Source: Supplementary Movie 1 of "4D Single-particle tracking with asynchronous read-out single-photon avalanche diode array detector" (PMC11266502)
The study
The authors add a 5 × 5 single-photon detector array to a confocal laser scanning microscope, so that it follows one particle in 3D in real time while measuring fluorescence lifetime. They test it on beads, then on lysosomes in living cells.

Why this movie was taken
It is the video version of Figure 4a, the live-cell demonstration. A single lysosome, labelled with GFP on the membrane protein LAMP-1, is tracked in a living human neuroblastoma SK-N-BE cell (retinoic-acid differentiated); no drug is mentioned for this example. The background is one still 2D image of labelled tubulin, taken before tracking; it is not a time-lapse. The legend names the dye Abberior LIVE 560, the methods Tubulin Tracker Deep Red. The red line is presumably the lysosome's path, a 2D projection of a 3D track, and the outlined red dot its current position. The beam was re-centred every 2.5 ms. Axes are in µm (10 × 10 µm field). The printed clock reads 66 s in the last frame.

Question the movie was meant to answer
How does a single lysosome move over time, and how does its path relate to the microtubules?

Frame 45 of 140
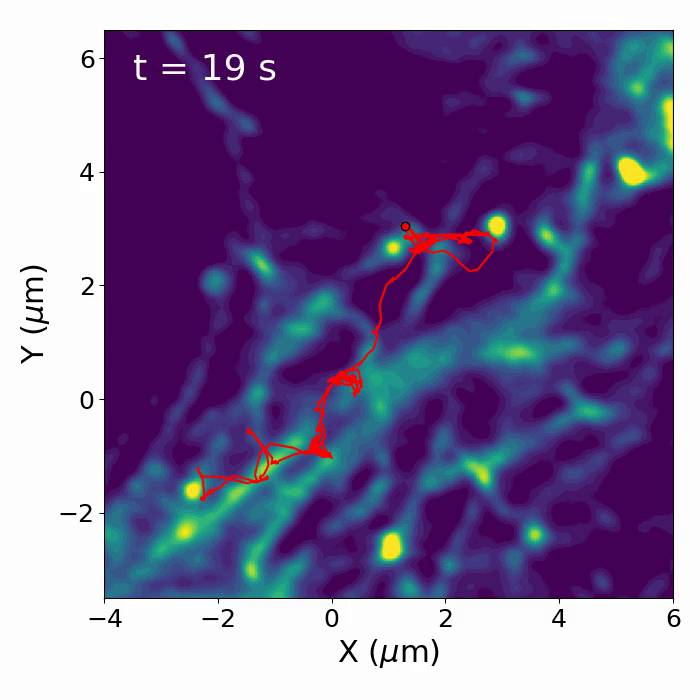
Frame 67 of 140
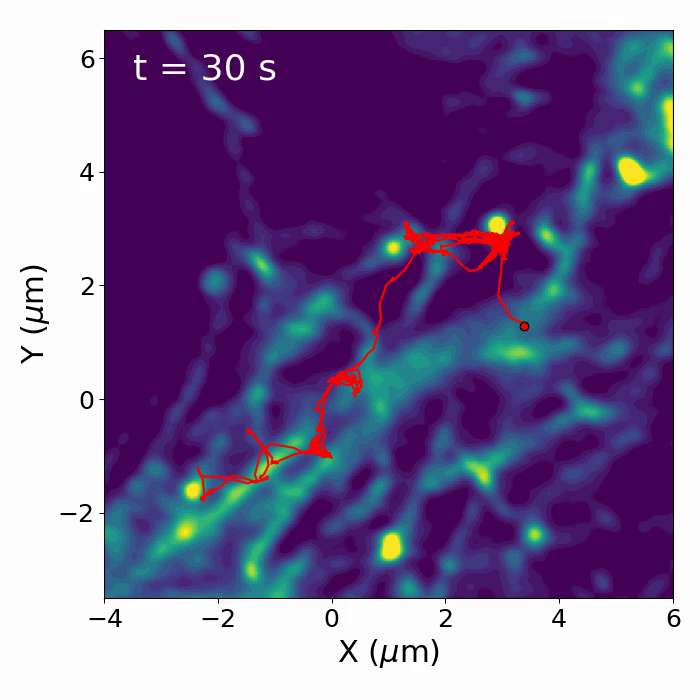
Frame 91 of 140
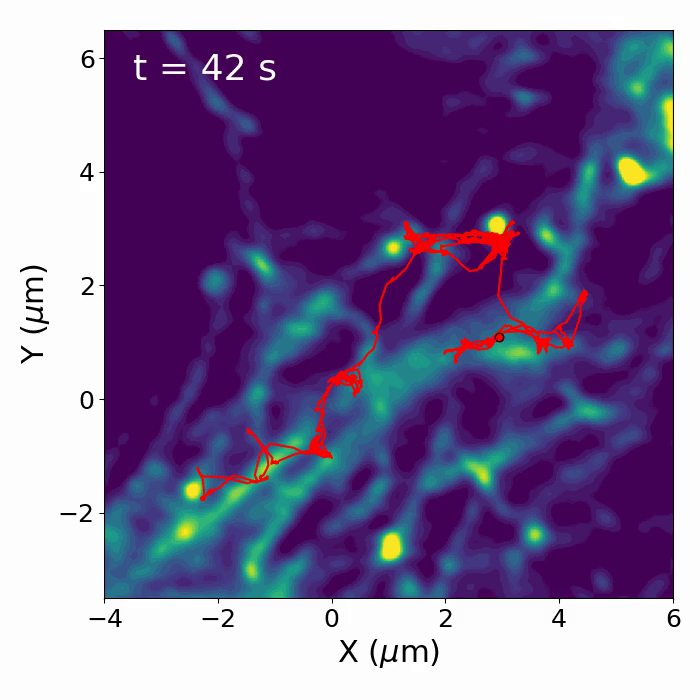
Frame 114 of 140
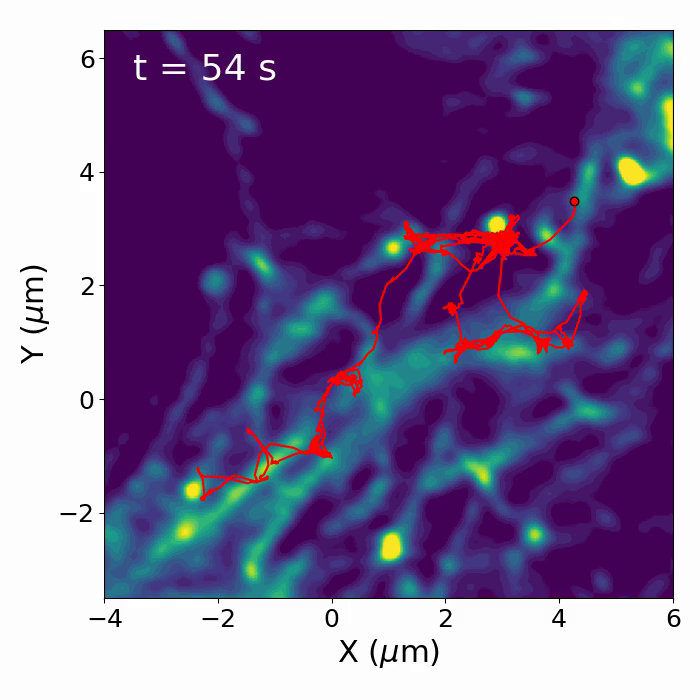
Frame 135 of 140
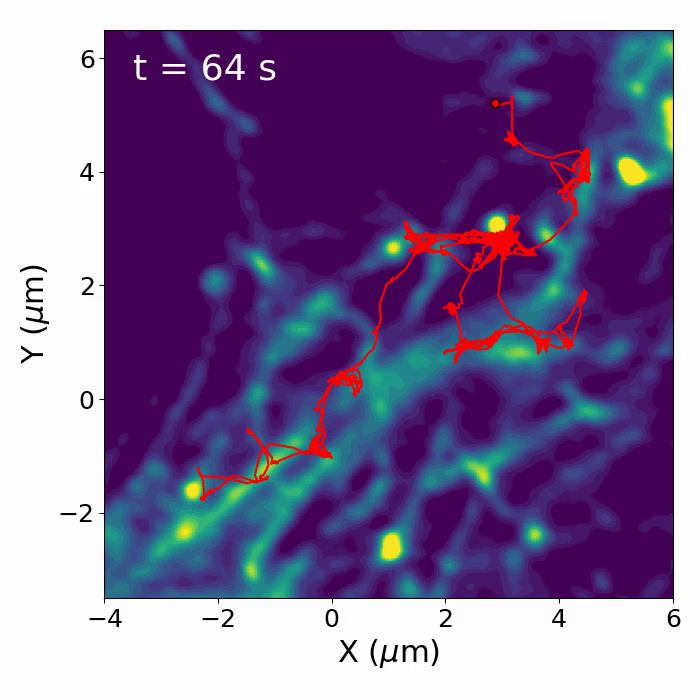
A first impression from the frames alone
Escapes appear to be rehearsed: a short sortie points along the later exit. Seen in frames: at 27 s (frame 60) the lysosome probes away from the spot toward the thick band, and the 30 s escape (frame 67) leaves from about the tip of that probe. At 51-52 s it makes a short outing on the band-distal side of the site (spike in frame 111), and the 54 s escape (frame 114) extends that same line. The accumulated hold is star-shaped, with a few spikes, rather than a round cloud. Inference: the lysosome may briefly engage the tracks that meet here and fall back until a motor team wins, so a hold would be repeated failed departures, not passive trapping. Not every spike becomes an exit (the 48 s spike in frame 103 does not), so two cases could be chance. The notes say the 51-52 s outing includes a large depth change, so the second case is also partly axial.

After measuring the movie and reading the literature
Lysosome exit "rehearsals" match no better than chance
Of two departures said to retrace an earlier short outing, one does and the other only shares a corner, which is what chance could give, and because the light signal jumps about 15- to 20-fold at both departures it is not certain that the same lysosome made the outing and the departure.

The claim is that a held lysosome twice makes a short outing along the route it later takes to leave. The deciding tests, many holds at 2.5 ms and a view of neighbouring lysosomes, cannot be run on this movie; the small test that could be run does not support the claim.

In the pixels, 1 of 2 cases holds. At 27.2 s the marker moves 0.35 µm out at -84°, and the 30 s exit passes about 0.03 µm from that tip at about -91°, at a similar depth. In the second case the exit leaves from near the tip of the 51 s spike and then turns about 70-90°, so the two share a corner rather than a line. Depth also changes from -2.6 to -0.9 µm around that outing, so the hold just before the second exit is not at the earlier site.

Matches are cheap. Only 1 of 5 sampled sorties in the first hold pointed along the exit. A random exit would match as closely with probability 0.19; for the second case it is 0.18 if only the first leg counts and 0.42 for the onward direction. With so few sorties this does not exclude a weak effect.

Identity is the second problem. Supplementary Fig. 20 shows the light signal rising about 15- to 20-fold at both exits and at the 51 s outing, with lifetime rising too. Over the trajectory, 18 of the 20 largest steps contain such a rise, against 6.7 expected by circular shifts (p = 0.004; rises read by eye). Reviewer 2 suggested that the beam hops from a bleached lysosome to a brighter one. I put a change of object at one or both exits at about 55%. That is inference: the same association fits one lysosome that brightens as it moves.

Measurements against hand-over: 11 of 41 large steps have no flux rise; the exits are smooth curves and stops are mostly further apart than the 0.65 µm field; some paths are retraced. A moving bright vesicle could still carry the beam away, but nothing here shows one.

Either way, rehearsal is not needed. The cause of the holds, and any motor contest, is untested, and nothing here extends beyond one trajectory. Motor-engaged pauses with rocking (PMC12937800) and switching or reversal at intersections (PMC5482975) are already published. What would be new is prediction of the exit by an earlier sortie, which is not shown here.

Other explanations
1. One real lysosome, dim when stopped (quenching or rolling, as authors and Reviewer 3 suggest) and brighter when moving, with chance or shared-track overlap: about 40%. For: smooth exits, retraced paths, 11 of 41 large steps without a flux rise; Rebuttal Fig. 8 shows no flux-lifetime relation after nocodazole. Against: 15-20-fold sub-second brightening is large for one organelle.
2. Hand-over at one or both exits: about 55% (above). Rivals 1 and 2 both leave the rehearsal unsupported.
3. True rehearsal, failed departures along the later exit: about 3%. For: case 1 in x, y and z. Against: 1 of 2 exits, 1 of 5 sorties, chance level, identity in doubt.
4. Drawing artefact: excluded for case 1 and the case 2 corner; marker, line, Rebuttal Fig. 9 and Supp. Fig. 20 agree. The 2D projection hides the case 2 depth change.

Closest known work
Nearest opened: PMC12937800 (selected passages): pauses are motor-engaged, with back-and-forth rocking in traps and motor force setting escape. Same: holds are active. Differs: Rab6A vesicles and Rab5 endosomes; no sortie-to-exit test in what I read.
PMC5482975 (selected passages): endolysosomes pass, pause, switch or reverse at microtubule intersections (citing Bálint 2013); about 25% change 3D position. Differs: tracks resolved; no sortie-to-exit test seen.
PMC10645962 (selected passages): several cargos jam at one intersection, so a crowded site is plausible.
PMC11266502 (source, opened): same trajectory, hopping debate.
PMC10662051, PMC3573032: openings only; reversals and filament switching.
Left as new: only the idea that an earlier sortie predicts the exit direction, which this movie does not support.

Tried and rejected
My first draft called the finding an artefact at 65%; lowered, because object change is untested and several measurements fit a single lysosome. Earlier marker detectors locked onto line gaps and were discarded. The rotation test was run on sampled points: 5 and 3 sorties at about 0.5 s sampling, so it has little power and cannot exclude a weak effect. A rank test on steps ignored autocorrelation; the circular-shift test replaces it. Flux rises were read by eye after knowing the path, and with the +/-0.15 s window 35% of intervals count as containing one. Depth anchors were also read by eye, so absolute z is not independent of Supp. Fig. 20; fit residual about 0.1 µm. Exit speed is unresolved (at least 1.68 µm within 0.5 s). Nothing on rehearsed exits surfaced in eight searches; Bálint 2013 did not come up.

